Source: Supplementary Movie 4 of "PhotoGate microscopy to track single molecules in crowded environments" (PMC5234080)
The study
The authors develop a live-cell imaging method in which a focused laser bleaches a region and then repeatedly sweeps its boundary, to control how many fluorescent molecules enter. They apply it to the signalling protein APPL1 and to the receptor EGFR.

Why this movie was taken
It applies the method to APPL1, which localises to early endosomes. A human U2OS osteosarcoma cell transiently expresses GFP-tagged APPL1 (greyscale; brighter means more unbleached GFP). Before bleaching, endosomes appear as spots brighter than the diffuse background. Cells in these experiments were pretreated with nocodazole to immobilise endosomes. A region 17 µm across was bleached with forty outward laser spirals of 300 ms each; the gate beam then swept its edge every 2 s. Gate-beam frames were removed. TIRF imaging, one panel, 29.9 x 29.9 µm, scale bar 5 µm; 6.7 frames per second (50 ms exposure, 100 ms dark). The first frame has no clock; the last usable one reads 43.20 s.

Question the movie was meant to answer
How does APPL1-GFP signal behave over time inside the gated region, and where do any spots lie relative to the earlier endosome positions?

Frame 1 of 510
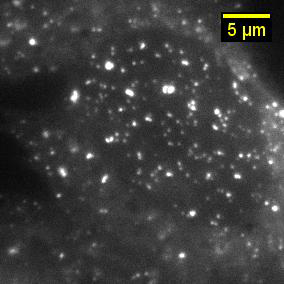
APPL1 is an adaptor protein that divides its time between the cytosol and the membrane of a young class of early endosome. In other work, its BAR and PH domains bind curved, lipid-rich membrane and the small GTPase Rab5 recruits it, so each endosome's coat reflects a balance between arrival and release. Here the U2OS cell appears to be in its pre-bleach state: scores of endosomes carry APPL1-GFP as compact spots, over a dimmer haze that is probably mostly cytosolic protein near the coverslip, the only layer TIRF excites.

The endosomes differ widely in APPL1 load. Many are faint and diffraction-limited, while a few are very bright or paired, which could mean larger vesicles, more coat per vesicle, or neighbours too close to resolve. They are scattered through the cell's underside, some in small clusters; with microtubules depolymerised by nocodazole, motors should have no tracks to carry them, though one frame cannot show that they are still.

Bleaching will darken the resident APPL1 without removing the endosomes. Unbleached molecules that later get past the gate could then reveal, as sparse new spots, whether cytosolic APPL1 docks on those existing endosomes or elsewhere, and how long it stays.

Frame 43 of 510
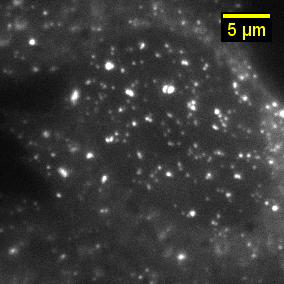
The endosomes are holding their places and most of their APPL1 load, so the cell still looks unbleached. Across the central underside, the bright pairs and clusters keep the same arrangement, which supports the earlier expectation that nocodazole has removed the tracks for long-range transport. Their old positions should therefore be a usable map for later arrivals.

The hold is not absolute. A few spots toward the lower part of the field have shifted by roughly 0.2-0.5 µm, and some elongated endosomes in the lower-left part of the cell have changed outline. That is probably confined thermal jostling, or close neighbours rotating or separating, rather than directed motor transport, though two positions cannot exclude short runs. Faint spots that dim or appear may be vesicles moving in depth through the TIRF layer.

Steady brightness does not mean a static coat: arriving APPL1 could be replacing departing molecules unseen, because both are fluorescent.

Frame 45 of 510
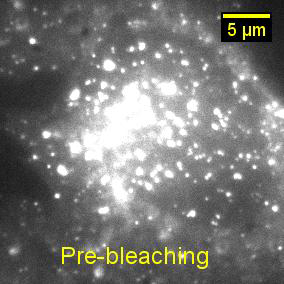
The first bleaching illumination has probably just struck APPL1-GFP in the middle of the cell, making it fluoresce harder before it is destroyed. "Pre-bleaching" most likely names this clearing step. Between adjacent frames the central underside goes from discrete endosomes to a saturated mass, while spots farther out brighten less. Recruitment could hardly raise endosomes and the haze between them so abruptly, so this should not be read as APPL1 binding. Faint spots that now stand out were probably already carrying some APPL1.

The glare is patchy and irregular, with a separate bright clump below it. Because the focused beam reaches above the TIRF layer, it may be exciting deeper APPL1-rich endosomes or thicker cytosol, perhaps near the nucleus; the beam's path could also shape the pattern.

Recognisable endosomes around the glare, including the bright pair now merged by saturation, remain near their mapped positions. No loss of APPL1-GFP is visible yet.

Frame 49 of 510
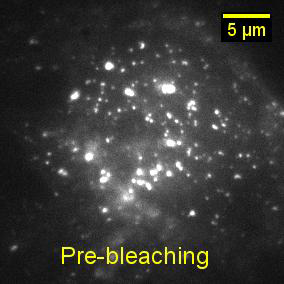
The bleaching beam is still exciting APPL1-GFP in the middle of the cell, and how much has been destroyed is not yet clear. The dense central signal breaks into separate endosomes, first in the middle and then toward its lower-left edge, where the last glare shrinks to a few spots. That spread fits an outward-spiralling beam destroying GFP, perhaps including deeper APPL1, but a moving beam and lifting saturation would also separate neighbours, and the central endosomes remain bright.

The endosomes themselves are staying put: the central trio, the bright pair and the lower clusters keep their arrangement. Their different brightness probably reflects unequal starting APPL1 load as well as unequal light dose.

The final drop is different. Endosomes and cytosol dim together across the field, even far outside the illuminated middle, within one recorded step. Coat release or diffusion would hardly be so uniform, so excitation or display scaling probably fell. This suggests the earlier field-wide brightening was also mainly an illumination change, and peripheral dimming should not be counted as APPL1 loss.

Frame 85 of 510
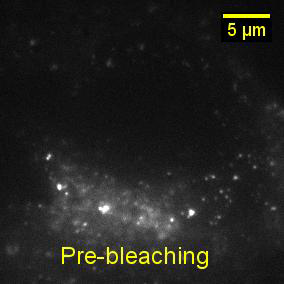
APPL1-GFP is now being destroyed on endosomes and in the surrounding cytosol from the cell's middle outward. The left-of-centre endosome goes dark first, then the central trio, the bright pair and the lower clusters, while endosomes near the rim, including the isolated bright ones low in the cell, keep signal at their mapped positions. That outward order fits bleaching rather than coat release; the membranes are probably still there, carrying dark protein.

The bright sector travels round the darkened area about three times, always in the same direction, lower rim to right, top and left, and each turn lies farther out. It therefore marks where the spiralling beam was during each exposure, although sampling of much faster spirals could make its motion look slow. Upper endosomes that look faint now were bright shortly before, when the sector passed them, and are not all bleached.

Low in the cell, haze persists where most clustered spots have vanished. Mobile cytosolic APPL1 may be diffusing in faster than it can rebuild endosomal coats, although deeper out-of-focus protein could contribute. Repeated spirals would be needed to exhaust such a pool.

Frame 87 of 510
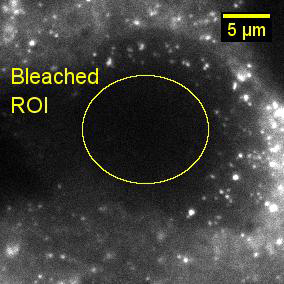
The cell now has a central underside essentially empty of fluorescent APPL1, with neither endosomal spots nor cytosolic haze visible inside the outlined region. The endosome membranes have probably stayed, carrying bleached APPL1, so any later spot should report an unbleached molecule coming in. The sudden brightening of the outer cell is not recruitment: contrast or illumination evidently changed as bleaching ended.

The clearing reaches past the outline. The lower-left clusters, bright in the beam just before, are now faint or gone, whereas endosomes above and to the lower right keep APPL1-GFP at their mapped positions, confirming that many upper ones escaped bleaching.

Around those survivors the haze is dim, rising toward the periphery. Mobile cytosolic APPL1 probably diffused into the beam and was destroyed, while endosome-bound protein outside it was retained, although cell thickness could shape this gradient too. The low haze I attributed partly to inward diffusion has largely faded with the beam, so deeper protein is a stronger explanation.

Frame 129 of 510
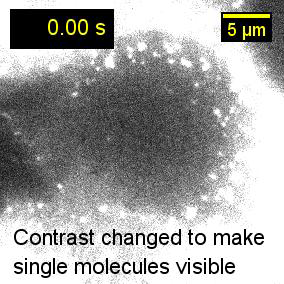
The cell is at the start of the gated observation, with a central pool that is heavily depleted of fluorescent APPL1 but not truly empty. Stretched contrast accounts for the apparent flare at the periphery, so it is not recruitment. The same stretch shows haze in the bleached cytosol, brighter than the dark wedge at left, which is probably outside the cell. That haze could be residual mobile APPL1-GFP, deeper out-of-focus protein or autofluorescence, so my earlier "empty" was limited by the display.

Most spots around the clearing are surviving endosomes: those above, to the right and at lower left match faint or bright spots already seen after bleaching. The double spot at upper left lies on a bright, elongated endosome of the unbleached cell. Their unchanged positions support continued immobilisation.

Well inside the former outline, one faint spot stands out left of centre, within about 0.2 µm of a bright endosome seen before bleaching, and a fainter smudge marks the site of the old bright pair near the upper edge. Each could be newly docked APPL1 or an incompletely bleached endosome. The central endosomes clearly have not rebuilt a bright coat, leaving a background dark enough for individual arrivals to show.

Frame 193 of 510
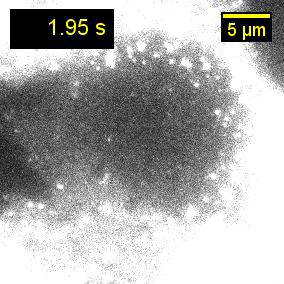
Fluorescent APPL1 is showing at a few places in the depleted underside, while the centre as a whole stays dark. The faint spot left of centre is still on its earlier endosome nearly 2 s later and slightly sharper, so noise is now unlikely. It fits bound APPL1-GFP, because a molecule diffusing in cytosol would blur away within an exposure, though incomplete bleaching remains possible. A lower-middle spot also flickers on near 1 s, over another mapped endosome.

Toward the lower left of the clearing, a small group of spots has emerged from a barely visible patch, roughly 0.6 µm from a bright endosome that was bleached there. Docking on old membrane is likely, although a labelled vesicle rising into the TIRF layer would look similar.

The gate acts visibly at about 1.35 s: the upper-left endosome and a ring of cytosol around the clearing dim together within one frame, then begin to brighten. That fits APPL1-GFP being destroyed along the boundary and fresh protein moving in behind it. The stronger rise in haze at the end lifts the cell-free wedge equally, so it is a change in light rather than inflow.

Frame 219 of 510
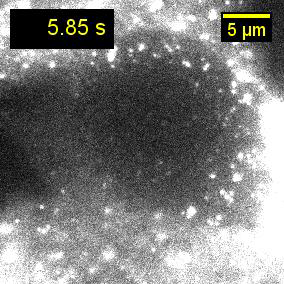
The gate is now beating on the boundary pool of APPL1. Near 3.3 and 5.4 s a ring of cytosol around the clearing dims within one frame, then regains its signal over the next two seconds, as expected if each sweep destroys fluorescent protein there and mobile molecules diffuse back. The upper-left endosome follows: its spot builds before each sweep and is cut back by it, so its flares probably report APPL1 rebinding between sweeps, although recovery of dimmed GFP could add to this.

The general fall in haze is different. It reaches the centre and the cell-free wedge in step, so it reflects weaker light or bleaching across the cell rather than drainage at the gate. Endosomes emerging from the glare at the rim are survivors, not new recruits.

Inside, the left-of-centre spot weakens but is still detectable when neighbouring frames are averaged, as partial unbinding or bleaching on an endosome would produce. In the lower middle, two spots persist. The lower one lies within about 0.2 µm of a mapped endosome; the upper is about 0.5 µm from the nearest, so its match is uncertain. Roughly ten sites now carry weak signal, including some in the centre.

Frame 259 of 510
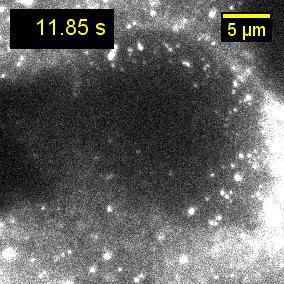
Unbleached APPL1 keeps visiting the gated underside without rebuilding bright coats. At upper left, the two ends of an old elongated endosome, nearly 1 µm apart, brighten unequally and are cut back near 7.4, 9.4 and 11.4 s, each time with the ring of cytosol around the clearing. Their bright moments near 8.85 and 10.80 s fall just before sweeps, so APPL1 probably reloads this membrane within 2 s of being bleached there.

Farther in, spots ignore this rhythm. The left-of-centre site stays occupied. One lower-middle spot holds its place through most of the six seconds, its upper neighbour fades near the end, and a spot nearer the centre, about 0.3 µm from a mapped endosome, appears by about 6.5 s and remains. Another toward the lower left shows from about 8 s. Their stability suggests membrane-held APPL1 with dwell times of seconds, but a site can also be refilled between glimpses.

Outside, haze ends lower, in step with the cell-free corner, so gate drainage cannot be singled out. Several endosomes along the upper-left border have dimmed or vanished, whereas many at the right keep their signal; release without fluorescent replacement, or bleaching near the beam, could explain the losses.

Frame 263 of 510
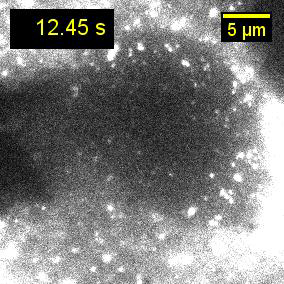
The gated underside still holds only a few clear membrane-bound APPL1-GFP signals and shows no clear net recruitment over these 0.6 s. The upper-left endosome, cut back by the sweep about a second before, sharpens by the end. A general brightening helps, but its signal gains far more against the background than the left-of-centre and central spots do, so APPL1 is probably reloading there before the next sweep. The left-of-centre, lower-left and lower-middle spots, and the fainter one nearer the centre, all keep their places, as molecules held on stationary membrane would.

Around the clearing, endosomes hold their positions while haze jumps mainly between 12.15 and 12.30 s. The clearing and the cell-free corner lighten by a similar proportion in that one step, and the same kind of step recurs about every 1.5 s, out of time with the 2 s gate. It is therefore a change of light across the field, not mobile APPL1 diffusing inward.

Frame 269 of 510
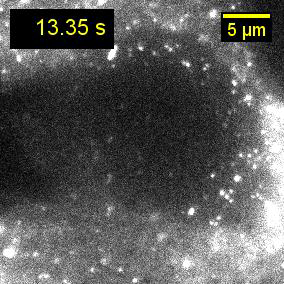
The gate strips APPL1-GFP from the upper-left endosome here. Its two ends sharpen until 13.20 s and nearly vanish by 13.35 s, on the same 2 s rhythm as earlier losses and together with the cytosol along the clearing's edge. Destruction of fluorescent protein by the sweep explains this better than unbinding; the membrane itself has probably stayed.

By coincidence, haze drops across the whole cell in the same step and the cell-free corner darkens too. Mobile protein could hardly drain several micrometres in 0.15 s, so excitation or stray light most likely fell. The two effects separate at the spots: left of centre and in the lower middle, APPL1 dims only about as much as its surroundings and holds its place on stationary membrane, whereas the upper-left signal loses much more.

Compact endosomes around the right rim stay bright and fixed, while broader signals at the top and bottom fade with the light. Shallower excitation could add to that contrast by sparing membranes near the coverslip. No clear new recruitment is visible over this interval, although the upper-left site was brightening until the sweep.

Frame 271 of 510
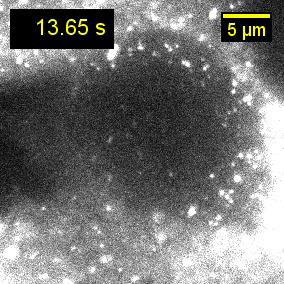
APPL1 is still not rebuilding coats inside the gate, and the cell-wide rebound is not recruitment. Haze changes little until 13.50 s, then rises by 13.65 s around the whole clearing and in the cell-free corner, while broad signals at the top and bottom return at their old places. So quick a reversal supports a change in excitation or stray light; mobile APPL1 could not refill the whole periphery in one frame.

Within the clearing, the left-of-centre spot holds its place throughout and the lower-middle one is clearer at the end, consistent with APPL1 held on immobile membrane. The upper-left endosome regains only a faint smear although the light has returned, as expected if the sweep destroyed its fluorescent APPL1 and replacements have had only a few tenths of a second to arrive.

Just beyond the upper-left border, a small spot appears beside a bright endosome by 13.50 s, before the rebound, and persists. It could be APPL1 docking or a vesicle moving into the TIRF layer.

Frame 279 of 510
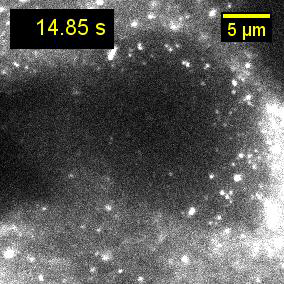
APPL1 is reloading endosomes along the gate's edge while holding on others farther in. At upper left, the diffuse smear condenses into a compact spot by 14.70 s, and toward the lower left a spot emerges by 14.40 s and grows in place. Both lie on the swept ring, and both survive the next step, when haze falls across the cell, so brighter excitation cannot explain them. They fit fresh APPL1 docking on stationary membrane after the last sweep, although an endosome moving toward the coverslip or GFP recovering from a dark state would look similar.

The left-of-centre spot is clearest around 14.10-14.25 s and then dims, but it remains well above noise. Some bound APPL1-GFP may have left or bleached without emptying the site. The lower-middle spot is still held. The small spot beyond the upper-left border fades in the general dimming, so its loss need not be release.

Most rim endosomes keep their places, but a few farther out shift by about half a micrometre, suggesting confined jostling persists.

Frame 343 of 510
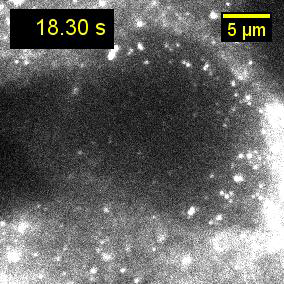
APPL1 keeps exchanging at scattered points in the depleted underside, still without rebuilding a coat. The authors box three faint APPL1 spots near the centre at 17.55 s. The lowest stays put at 18.30 s, about 0.3 µm from an endosome seen before bleaching, as a molecule held on that membrane would. The other two lie about 0.4-0.6 µm from the nearest mapped endosome; each stands above noise for about a second and then weakens. The movie pauses for the marking, so only 3.45 s of cell time have passed.

On the swept ring, the lower-left spot is cut back near 15.4 s, partly rebuilds, is lost again near 17.4 s and is returning by 18.30 s. The upper-left endosome dips and recovers on the same beat. APPL1 therefore reloads these membranes repeatedly between bleaching sweeps. Slightly farther in, a new spot appears by about 15.5 s and sharpens, while the left-of-centre site stays occupied.

On the lower-right border, one surviving endosome dims strongly although the general light has not fallen, so weaker excitation is unlikely; APPL1 release, bleaching or movement out of the TIRF layer could explain it.

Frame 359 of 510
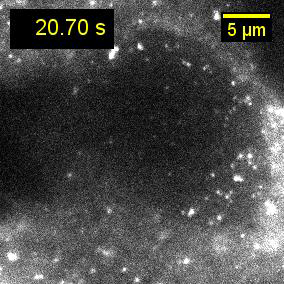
APPL1 is still arriving and leaving one site at a time inside the gate, without rebuilding coats. Toward the lower left, the spot on the swept ring is cut back by the pass near 19.4 s, reappears as a faint patch and is compact and brighter than before by 20.25-20.70 s. It grows as the surrounding haze falls, so brighter excitation cannot explain it; reloading of one stationary membrane with fresh APPL1 is the likeliest cause, although a vesicle approaching the coverslip would look similar. The upper-left endosome dips and refills with the same sweep.

A small spot close to the bright endosome at the lower-right border is lit again by 19.50 s, at a place already lit in earlier seconds, and persists. The lower-middle spot holds its place for roughly 2 s, as membrane-bound APPL1 would. Left of centre, the inner site stays bright while the outer spot fades to a trace.

The periphery loses haze between 20.25 and 20.70 s, but the clearing and the cell-free corner darken in the same steps, so light across the field fell. One lower-right endosome shifts about 0.35 µm by 19.95 s while its neighbours stay put, consistent with local jostling.

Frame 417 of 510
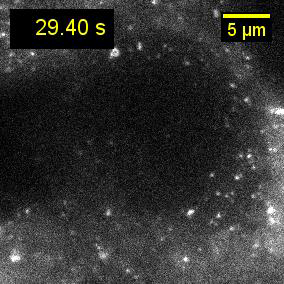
APPL1 keeps exchanging at fixed sites over these 8.7 s, without coats rebuilding. The left-of-centre endosome stays occupied throughout and is at its clearest near 28.8 s, although the last frame is a dim one. Toward the lower left of the clearing, a spot returns from about 22.5 s and is strong by 26 s, about 1 µm from the nearest bright endosome mapped before bleaching. Brief spots also light near the centre around 24-26 s. On the swept ring, the upper-left endosome is still cut back and refilled about every 2 s, while its lower-left counterpart refills less and less.

A lower-right border spot nearly disappears near 22 s and again near 26 s, returning each time at the same place, as release and fresh docking would produce; blinking or motion in depth remains possible. The spot beside the bright lower-right endosome is lost by about 25 s. A site on the clearing's lower edge brightens and stays.

Haze falls by roughly 3-4% per second, on top of repeating light steps. The cell-free corner falls alike, so bleaching by imaging or weaker light is likelier than drainage by the gate alone. The bright endosome at the right also ends dimmer.

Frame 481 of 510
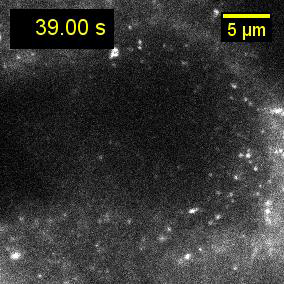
APPL1 is still visiting the gated underside site by site, without coats rebuilding. Toward the lower left of the clearing, a site that was faint at the start brightens by 31.05 s and stays visible through 39.00 s while creeping roughly 0.5 µm. That fits APPL1 held on a membrane that is tethered but not rigidly fixed, although refilling between views could prolong its stay. Near the centre, another spot appears by about 35.5 s and persists. The left-of-centre endosome remains occupied but weakens. The upper-left site brightens near 31.05 and 34.20 s and is cut back after sweeps, as repeated reloading would produce.

The refilled lower-right spot fades by about 34 s and returns only weakly, while the site on the clearing's lower edge breaks into a dim smear. The elongated lower-right border endosome stays about 0.5-0.6 µm long but looks narrower; another along the right resolves into a short chain. Neighbouring vesicles shifting or membrane tubules bending could explain both.

Haze, compared at equally bright moments, falls by about a quarter, and the cell-free corner falls too. Fluorescence is therefore still being lost across the field; the first frame of this interval was simply a dim one.

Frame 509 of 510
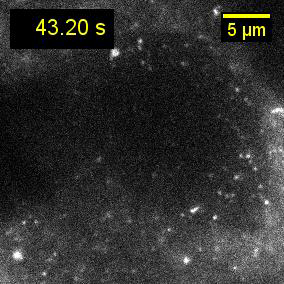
APPL1 is still sampling the gated underside without rebuilding coats, and the centre ends dark apart from sparse spots. Toward the lower left of the clearing, the spot that brightened by 31.05 s is still the clearest at 43.20 s, dimmer only as the whole field dims and shifted by about 0.2 µm. With its earlier return near 22.5 s and a dip near 29 s, the site has been occupied for most of 20 s, which suggests a tethered membrane that retains APPL1 or is refilled by it. Its link to an earlier endosome remains unproven. The spot near the centre fades by about 41 s, and the left-of-centre site weakens.

Along the right rim, most of the short chain disappears by 39.75 s, while many neighbours persist. Such joint loss more likely reflects vesicles or a tubule leaving the TIRF layer than simultaneous coat release, although the light also dips. A compact spot returns near the chain's upper end by 40.35 s and brightens, by return or fresh docking.

The elongated border endosome keeps its length of about 0.5 µm and only tilts slightly. A faint spot about 1 µm away lights again near 42.45 s. Haze keeps falling by roughly 2% per second across the field.

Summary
APPL1 exchanges between the cytosol and early endosomes; in other work, its BAR and PH domains are needed to bind active Rab5 (PMC2930004). Before bleaching (frames 1-43), scores of endosomes carried APPL1-GFP and mostly held position, as expected after nocodazole. Bleaching (about frames 45-86) moved outward in circles and destroyed fluorescent APPL1 across the central underside. The endosomes probably remained, carrying dark protein.

During gating, two behaviours appeared. On the swept ring, cytosol and several endosomes dimmed every 2.0 s (for example at 1.35, 13.35 and 19.4 s) and refilled before the next sweep; the upper-left spot lost about half its signal each time. Farther in, weak spots ignored this rhythm, held fixed sites for seconds and faded or were refilled. The left-of-centre site stayed occupied for most of 0-43 s; a lower-left one persisted from about 22.5 to 43.20 s.

No bright coat was rebuilt. Field-wide light steps about every 1.5 s and a steady fade also affected cell-free areas, so they do not report APPL1 movement.

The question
APPL1-GFP inside the gate stayed sparse. About seven weak spots were detectable at a time in the first seconds, 10-14 from about 6 s, then a plateau and slight decline as the field dimmed. In the authors' ungated recovery movie of another cell, signal in the bleached region more than doubled within 60 s and spots returned at earlier positions, so gating probably prevented that here.

Spots lie preferentially where endosomes were. Of 68 sites, 47% fell within 0.3 µm of an earlier endosome, against 15% expected by chance; the match was lost when the maps were shifted. The left-of-centre, lower-middle and bright-pair sites are examples. This supports docking on existing endosomes, although incomplete bleaching may explain the first spots. A minority, including the long-lived lower-left site, lie 0.5-1 µm from any match.

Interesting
Ring endosomes reload within 2 s of each sweep, while those farther in stay nearly dark. Supply of unbleached APPL1, rather than binding, may limit refilling. Confidence is moderate; GFP recovering from a dark state could mimic reloading. Varying the sweep interval, with a fixed-cell control, would test this.

The long-lived lower-left site crept by about half a micrometre and matches no earlier endosome well. It could be a displaced endosome, about 1 µm from a bright one, or a new membrane. Confidence is low. A Rab5 or membrane marker in a second colour would decide.

The lower-right border endosome turned by about 30° between 20.7 and 22.8 s and later looked narrower, at nearly constant length. A rotating vesicle pair is likelier than tubule growth, but I am confident only of the turn. Super-resolution imaging, with and without actin inhibitors, would distinguish them.

